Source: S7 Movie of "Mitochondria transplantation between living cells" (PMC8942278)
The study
The authors use FluidFM, a hollow atomic force microscope cantilever with controlled pressure, to enter single living cultured cells, suck out organelles such as mitochondria, and inject them into other cells.

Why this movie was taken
It is a check on what the probe does to the cell during extraction. One human U2OS cell is filmed by spinning disk confocal at 37 °C. A freshly coated probe was used, to make entry as gentle as possible; negative pressure then pulls on the cell contents. Left: mito-R-GECO1, a calcium sensor in the mitochondrial matrix (brighter when calcium rises). Middle: su9-BFP, marking the mitochondrial matrix. Right: merge, sensor red and matrix cyan. Magenta arrowheads mark the extraction site. The printed clock runs from 0.00 to 156.51 s over 334 frames (about 0.47 s apart). Scale bar 10 µm. The time at which suction starts is not stated.

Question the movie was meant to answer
Does calcium in the mitochondria change while the probe is in the cell and suction is applied, and does mitochondrial shape change, where and when?

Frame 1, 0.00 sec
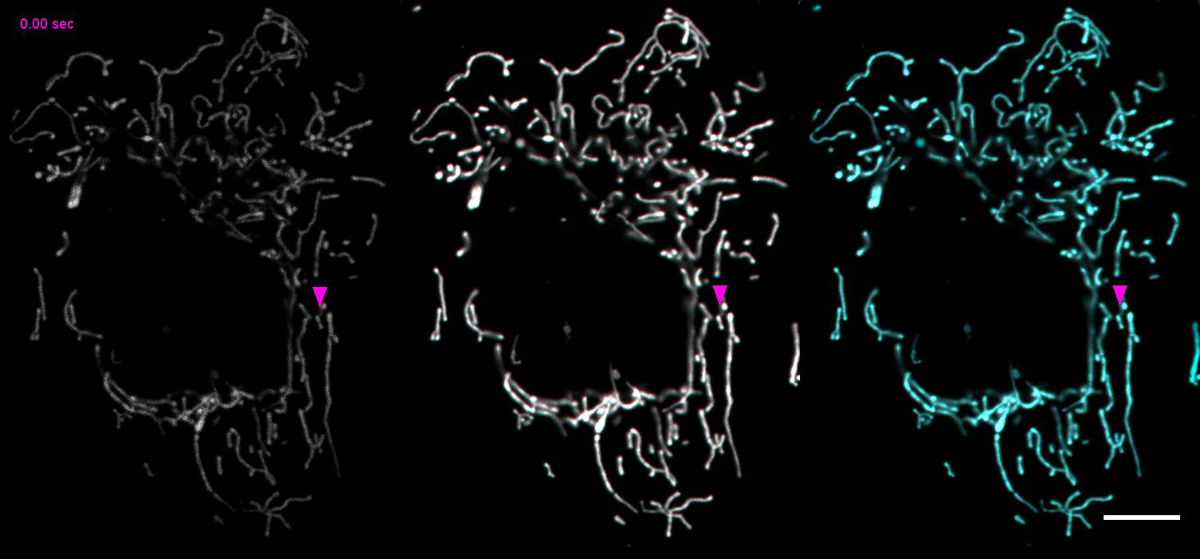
This U2OS cell keeps a spread-out mitochondrial network around its nucleus, the large mitochondria-free area in the middle. Su9-BFP fills the matrix and so reports shape: long, smooth, sometimes branched tubules reach into the flat periphery, with shorter rods and a few dots among them. In mammalian cells such tubules are held along microtubules and continually reshaped by fusion and fission, often where the ER wraps them.

The matrix normally holds little free calcium. When cytosolic calcium rises locally, through ER release or a leak in the plasma membrane, the mitochondrial uniporter takes it up, driven by the membrane potential, and mito-R-GECO1 brightens. Here the sensor is dim and fairly even along the tubules, and the merge is dominated by the matrix marker, which fits resting calcium, although a single frame gives no absolute concentration.

The marked extraction site lies in the cytoplasm beside the nucleus, next to long tubules running parallel to its edge. These show no obvious swelling or beading, so the network appears intact at this point. The experiment asks whether membrane entry lets calcium in, and whether suction pulls tubules out of shape, near the probe or cell-wide. Whether the probe is already inside cannot be told from these labels.

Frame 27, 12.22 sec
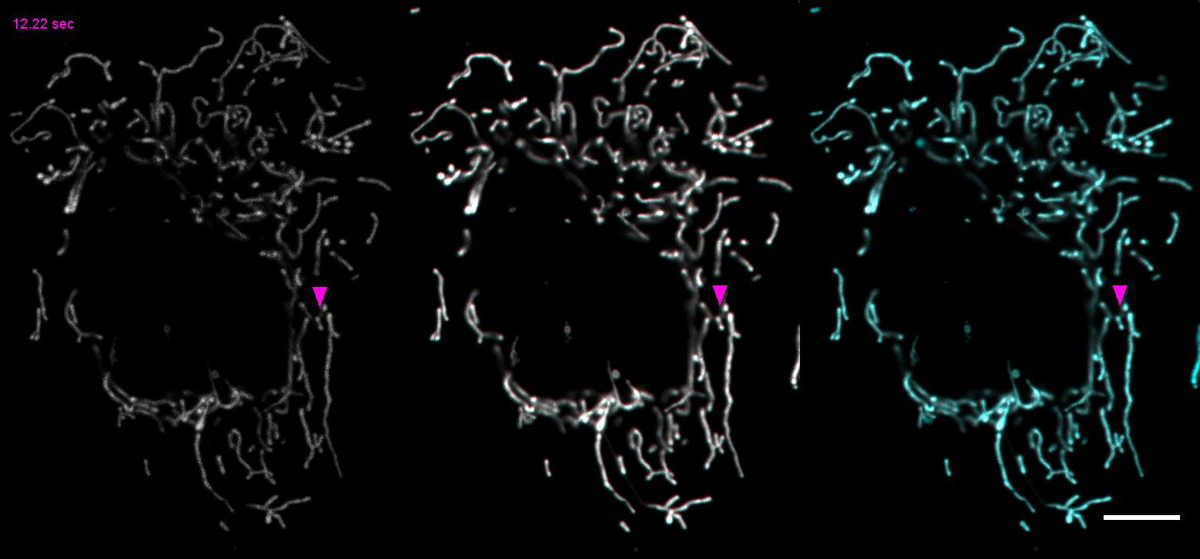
The mitochondria carry on with ordinary remodelling, and no calcium response starts at the probe. Mito-R-GECO1 does rise by about a sixth, but only in the first second and a half and equally in all mitochondria of the cell; it then stays level, without a flash or a wave from the arrowhead. R-GECO1 is known to be activated by violet and blue light (PMC3586699), so the start of su9-BFP excitation is the likelier cause of that rise than calcium entry. Any leak at the probe has been too small to load the matrix, or the membrane has not yet been breached.

Shape is also preserved where it matters most: the long tubules beside the extraction site keep their length, width and course, with no stretching toward the probe and no beading. Suction is either not yet acting or too weak to displace them.

Movement is gradual and mostly far from the probe. Short rods and curled tubules above the nucleus shift and bend, a looped tubule at the far upper edge opens out, and the branched cluster at the lower edge rearranges its arms. This scattered pattern fits motor-driven transport and tugging along microtubules better than one mechanical pull. Su9-BFP dims slightly, so a small change in the merge's colour balance should not be read as calcium uptake.

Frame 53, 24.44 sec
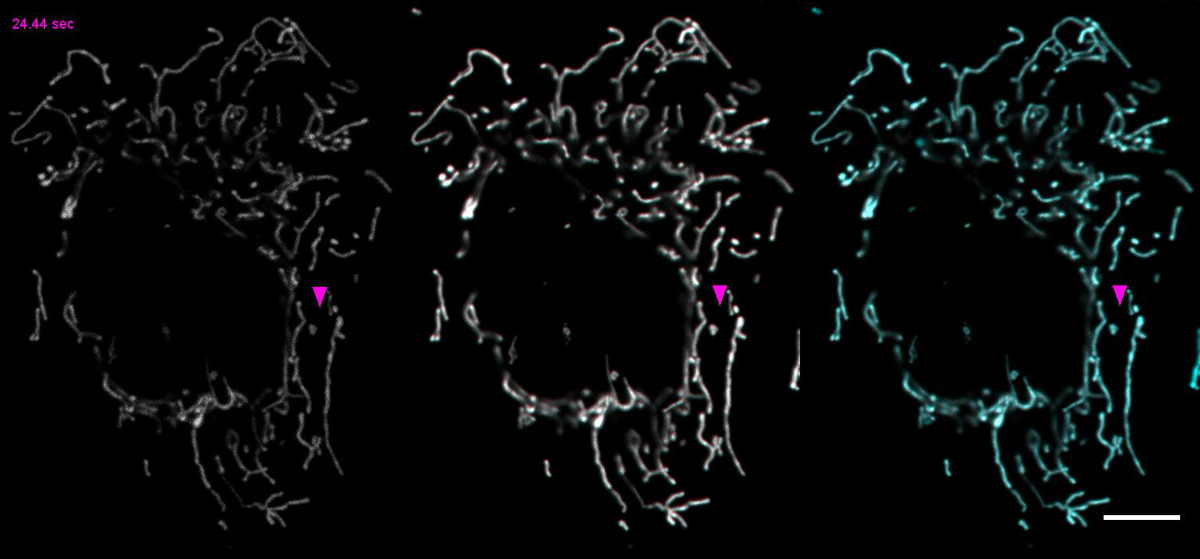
The mitochondria beside the extraction site are abruptly pushed aside, probably as the probe indents or enters the cell. Within the first two seconds after the last note, the tubule nearest the nucleus shifts toward it. The upper end of the long outer tubule moves away by roughly a micrometre, and the short rods just above bend into new positions. A clearing opens below the arrowhead with one small mitochondrion in it, either cut off from a neighbour or a rod now seen end-on.

The neighbours then hold these positions for about ten seconds. A fast, local, outward step that persists fits an object occupying the space better than motor transport, and it is the opposite of what suction should do, so aspiration has probably not begun.

Mito-R-GECO1 shows no rise, even in these displaced tubules, which stay long and largely unbeaded. If the membrane has been breached, any calcium leak is too small for the matrix to register. Elsewhere, slow remodelling continues.

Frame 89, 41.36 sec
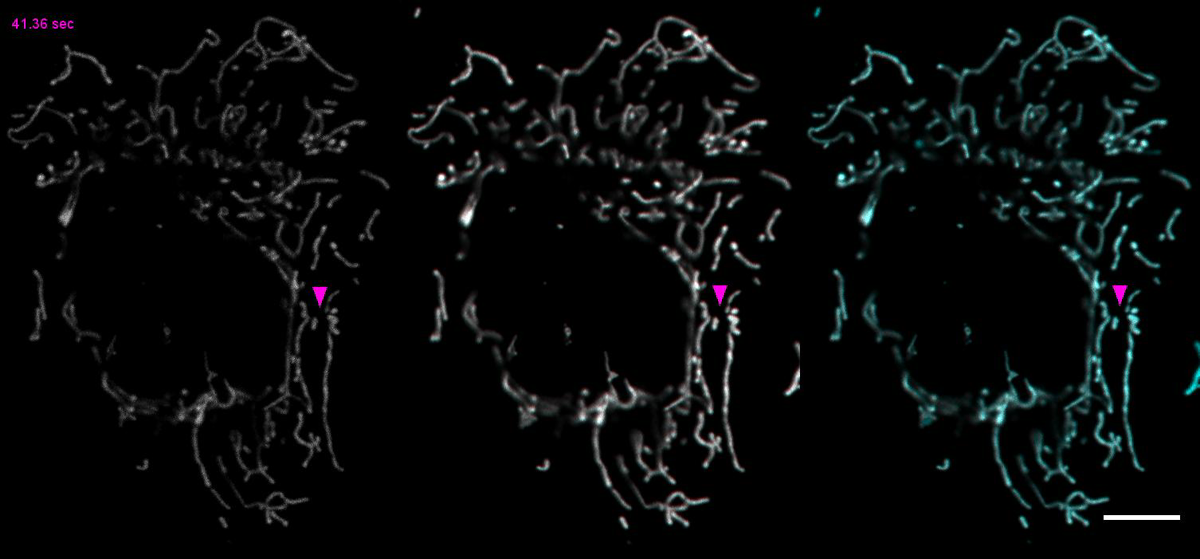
The mitochondria beside the extraction site drift back toward it and start to change shape, while matrix calcium stays at rest. From about 33 s the outer tubule's upper end returns, and by now it has undone its whole outward step; the inner tubule regains part of its own. The clearing therefore narrows. This fits a probe that pushes less or has sunk through the surface, or a first weak inward pull; the labels cannot separate these.

As it returns, the outer tubule's upper end becomes lumpy and ends as a short cluster of bead-like segments. The rest of the tubule keeps its width. So local a change could be early pearling under tension, but ordinary fission or overlapping rods are not excluded. In U2OS cells, pressing mitochondria with an atomic force tip provokes fission by Drp1 (PMC5679753), so contact alone could also do this. Nothing streams toward the site.

Above the nucleus, tubules that looked joined become a row of short, blurred pieces. They are probably leaving the focal plane, so this is not good evidence of fission. A forked tubule nearer the site curls into a near-closed loop.

Mito-R-GECO1 does not brighten, even in the beaded segment, relative to the matrix marker.

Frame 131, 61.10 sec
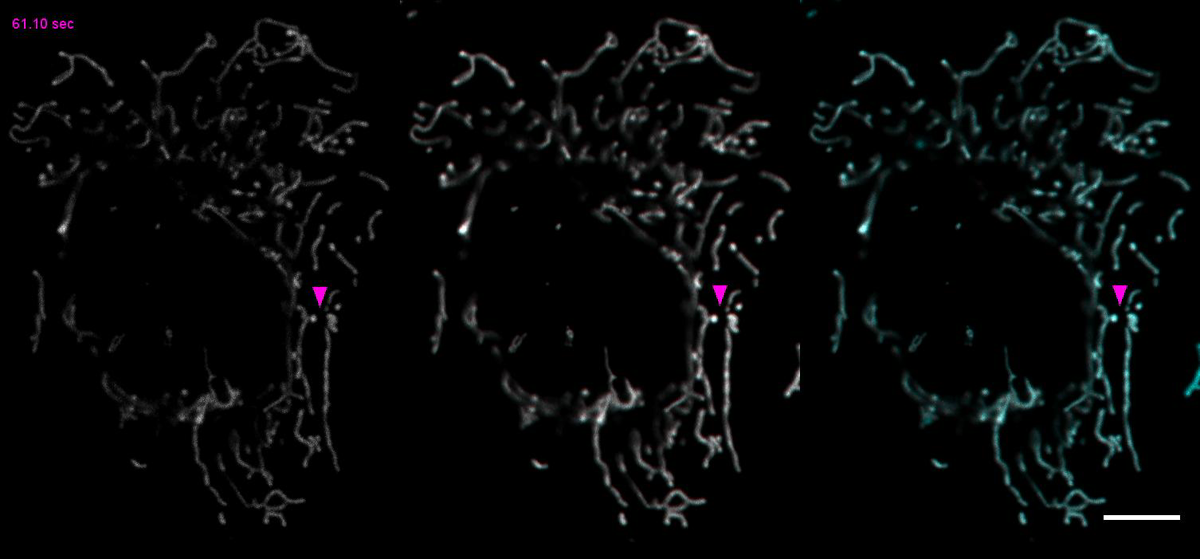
The mitochondria closest to the extraction site keep changing shape slowly, still without a calcium rise. The small mitochondrion below the arrowhead starts as a short rod and, by about 58 s, becomes a compact bright dot, while the upper end of the tubule nearest the nucleus comes to lie against it. The beads at the top of the outer tubule draw into a tighter clump, yet the shaft below stays long and straight. Such local rounding could follow weak tension or contact with the probe, but an end-on view or touching neighbours would look similar. Nothing is drawn out into a thread or lost, so there is no clear sign of aspiration.

The dot is brightest in the matrix marker and the merge stays neutral, which favours compaction over calcium uptake. Mito-R-GECO1 remains low cell-wide.

Farther away, the near-closed loop above the site opens again, and a thin tubule along the nuclear edge becomes clearer, probably by moving into focus. Both suit ordinary remodelling rather than a sustained pull.

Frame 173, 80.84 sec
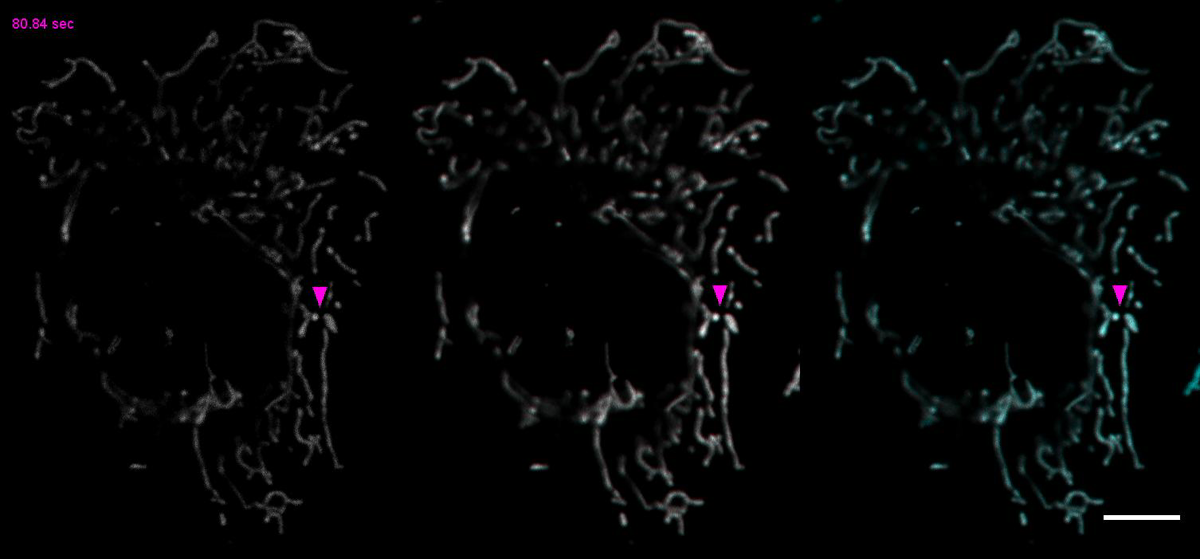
The mitochondria at the extraction site are now breaking up, probably because suction has begun to pull on them. First, by about 71 to 74 s, the clump at the top of the outer tubule draws into a compact oval, leaving a gap above the shaft. Then, between about 77.5 and 81 s, the tubule nearest the nucleus separates just below the bright dot: its upper part becomes a short, thick stump leaning toward the arrowhead, and its remainder begins lower down.

The stump, dot and oval now converge on the site. So quick and directional a change fits tension and recoil, the reverse of the earlier outward push, better than motor transport. Whether the membranes are fully severed or joined by a thread too thin to see is unclear.

Mito-R-GECO1 shows no flash in the stump and no wave beyond it. The stump's brightness appears in both markers, so shortened, thickened matrix explains it better than calcium uptake. Distant tubules stay long, so the damage is local.

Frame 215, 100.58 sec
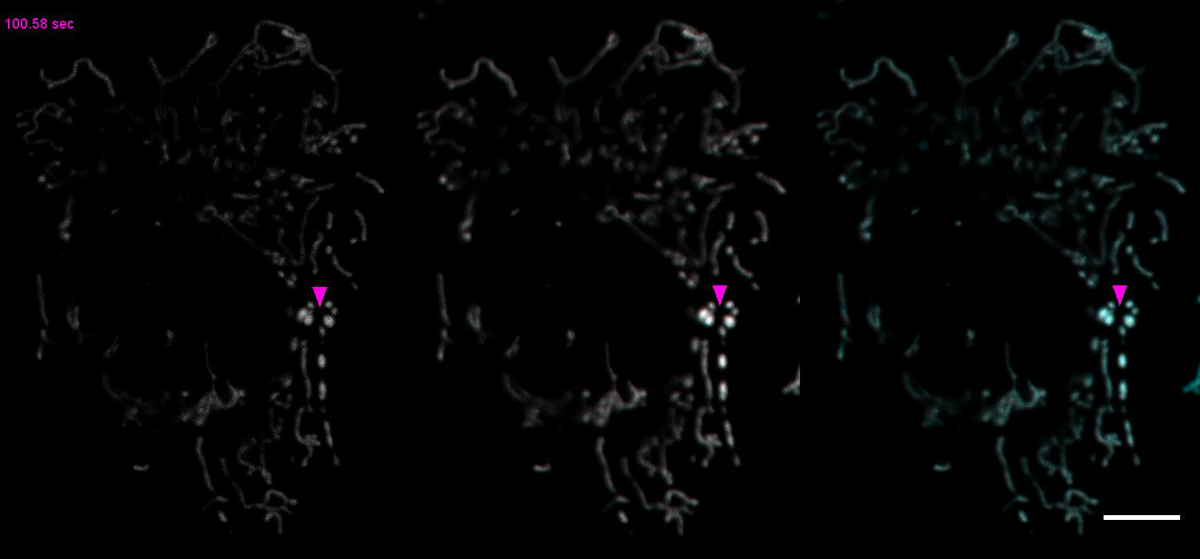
The mitochondria around the extraction site now break up into spheres, and the failure runs along individual tubules. The stump rounds up by 84 s, then little changes until about 91 s. By 94 s the strand along the nuclear edge has parted above the site, leaving bright spheres at the site and a beaded, retracted end above. By 97 s the long outer tubule swells and narrows along its shaft, and by 100.6 s it is a row of bright beads and short rods, with gaps up to about 19 µm from the probe, almost its whole length.

Membrane tubes under tension are known to pearl like this, so suction is probably pulling on the tubule. Near-simultaneous beading along the shaft is less typical of ordinary, single-site fission. Thin, matrix-poor necks may still join the beads, so complete division is unproven.

The beads brighten in both markers to a similar degree, which suits compacted matrix; no calcium wave spreads to other mitochondria, though a small local rise cannot be excluded. The inner tubule, which lost its upper end when the stump broke away, stays tubular below that break. A tubule already cut loose can probably no longer be pulled, which would explain why it escapes pearling beside one that is still held. No mitochondrion is clearly seen entering the probe.

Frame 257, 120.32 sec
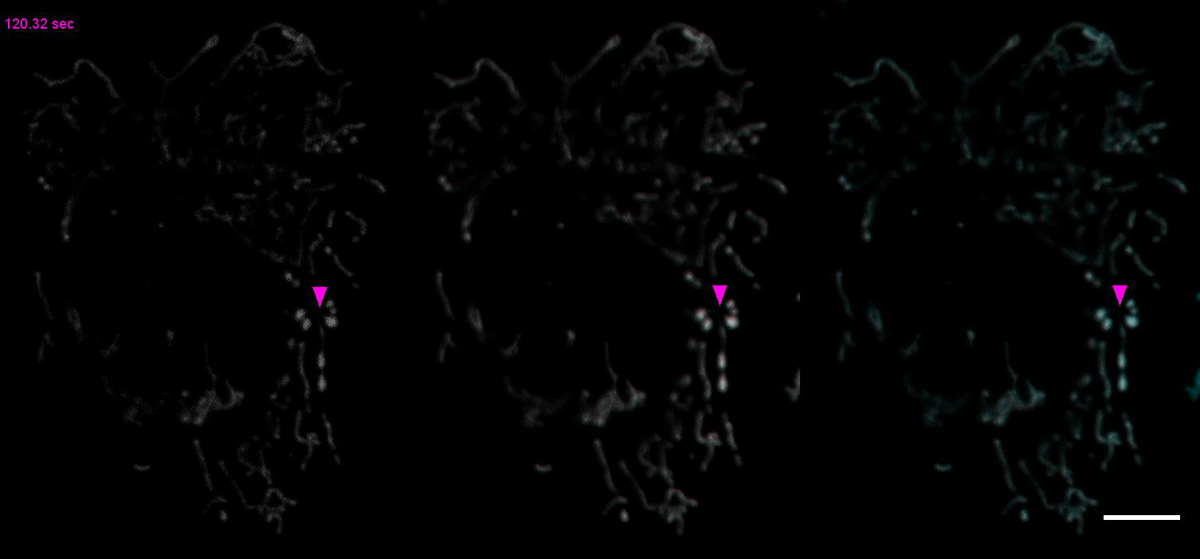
The outer tubule stops fragmenting, and its upper part begins to relax. From about 110 s a thin strand of matrix appears above its upper bead, reaching almost to the extraction site. By 120 s the two large beads have elongated, lie slightly closer together and are joined by a faint neck. Pearled tubes can refill their necks once tension falls, so these beads were probably still connected by membrane. Refusion is possible, but re-emergence along the old line suits persistent necks better.

Below the lower bead the opposite happens: the small bead in the gap disappears, and about 3 µm now contains no visible matrix between it and the tubule's lower pieces. The lower half has therefore probably separated, although a matrix-free outer membrane would be invisible here.

The spheres at the site stay round and separate, and the break in the strand along the nuclear edge stays open. None is clearly seen entering the probe, and the damage does not spread.

Mito-R-GECO1 shows no wave or lasting rise. The beads dim in both markers as they lengthen, which fits matrix spreading out plus a general fading of the cell; a small local calcium rise that has since decayed cannot be excluded.

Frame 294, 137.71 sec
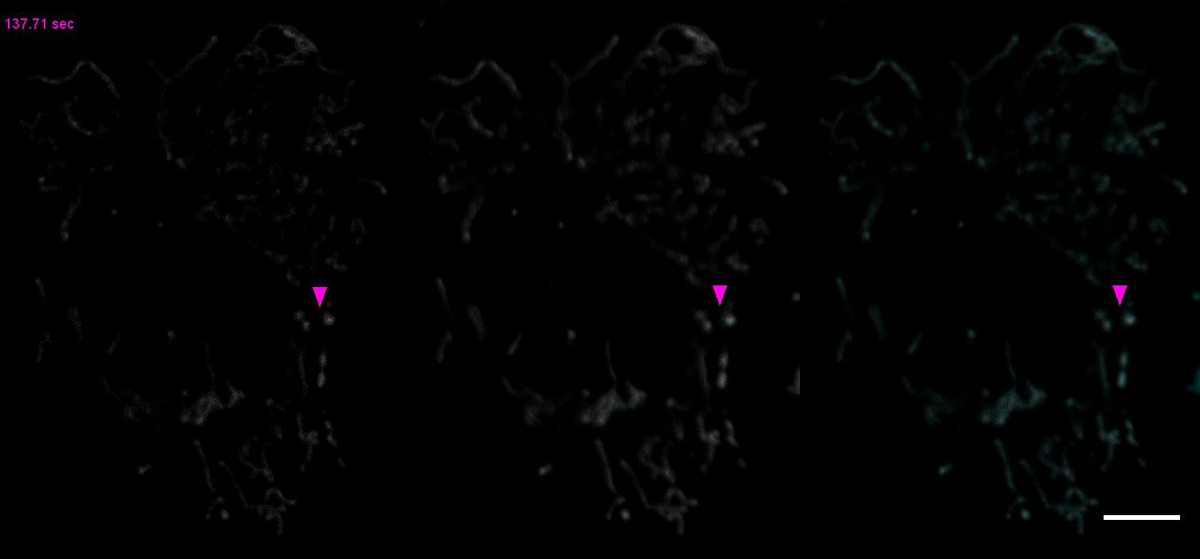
The cell drifts further out of the focal plane, with an extra, partly reversible dip around the extraction site, while no new fragmentation spreads from it. From about 126 s the tubules just above the site blur and shrink to faint pieces. The inner tubule and the paired spheres on the nuclear side almost vanish by 132 s, then partly return by 138 s. Structures that return in place were not aspirated. Peripheral tubules fade much less over these seconds, so the dip is local, perhaps as the probe shifts or the cell deforms around it. The small upper sphere on the far side stays faint, and its removal cannot be excluded.

The two large beads of the outer tubule persist, slightly elongated and almost touching, but the thin strand above them fades. The last note's case for relaxation and persistent necks is therefore less secure. The gap below the lower bead stays open.

Mito-R-GECO1 shows no flash or wave. Both markers have dimmed cell-wide, and unevenly: mitochondria in the thick region around the nucleus have lost far more than the small spots within the nuclear outline. A slow drift in focus explains that better than bleaching alone, so falling signal does not mean falling calcium.

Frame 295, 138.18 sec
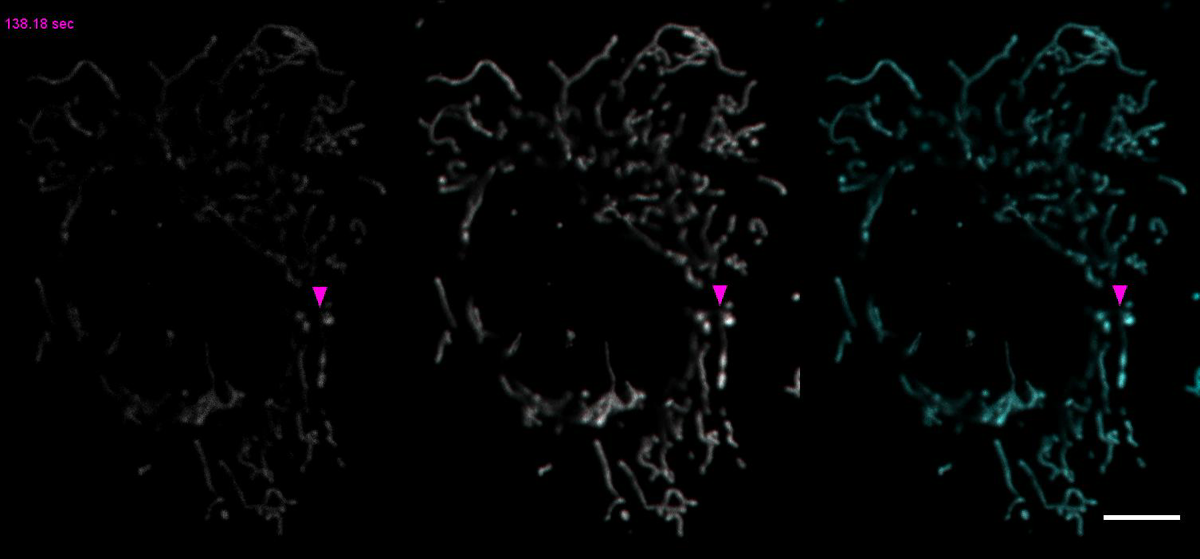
The mitochondria have almost certainly not changed physiologically in this half second; they have come back closer to the focal plane. Su9-BFP brightens about threefold throughout the cell, and also in fragments of neighbouring cells that the probe never touched. The gain is uneven, from about twofold in the spots within the nuclear outline to fourfold in tubules at the top of the cell, and blurred tubules become resolvable. Brighter light or a display change should scale everything alike, so a shift in focus, probably a correction by the operator, fits better. Mito-R-GECO1 only begins to brighten, everywhere at once, which is not how calcium entering at a puncture should spread.

The clearer signal shows what survived. The far-side upper sphere is still beside the site, so the last note's possible removal of it is not supported. A thin matrix strand again runs from the site to the upper bead of the outer tubule, too fast for regrowth, which restores the case for a persistent neck there. Below the lower bead the gap remains. The inner tubule remains long, and the tubules above the site are still present as curved rods. The spheres remain rounded, so the lasting damage is still confined to the probe's surroundings.

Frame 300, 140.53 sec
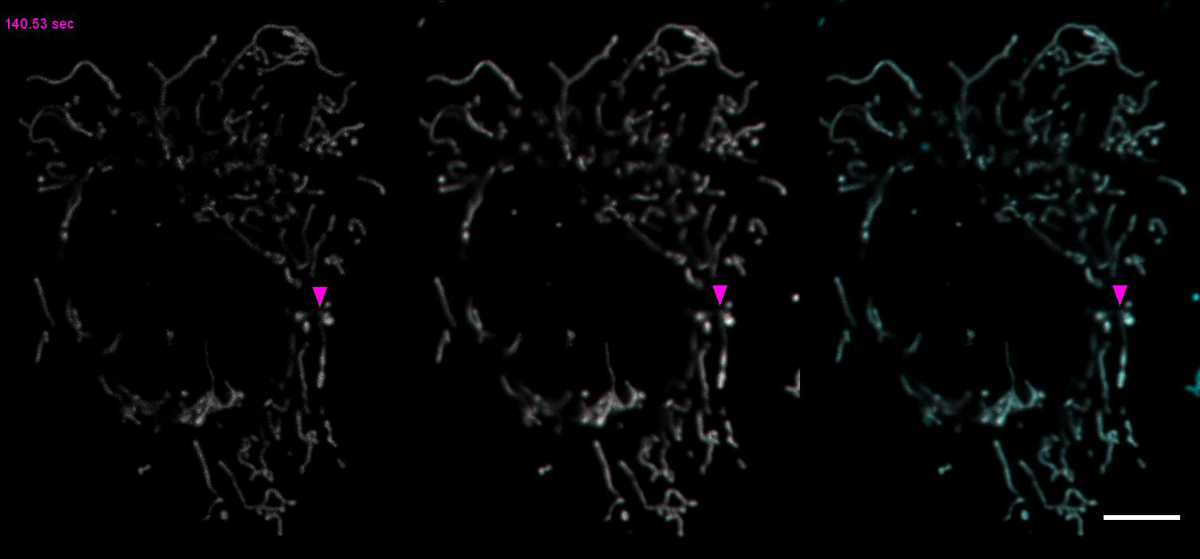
The rise in mito-R-GECO1 is probably not a calcium response but the sensor's share of the same return to focus. It brightens in every mitochondrion of this cell by 138.65 s, then stays level, with no wave from the probe. Its total gain over these two frames, between three- and fourfold, nearly equals that of su9-BFP, and the sensor does not rise relative to the matrix marker. Calcium should raise the sensor alone. The spots within the nuclear outline brighten least in both markers, as expected if the plane has moved.

The sensor completes its rise one frame after su9-BFP, probably because each frame records the sensor first and the matrix marker second, so that a focus change made between the two exposures shows first in the matrix marker. A rapid cell-wide calcium rise would need to coincide with this step and match it in size, which is unlikely.

Mitochondrial shape barely changes. The strand joining the site to the outer tubule's upper bead now shows in the sensor too, supporting a persistent matrix connection. The spheres stay rounded, and distant tubules stay long.

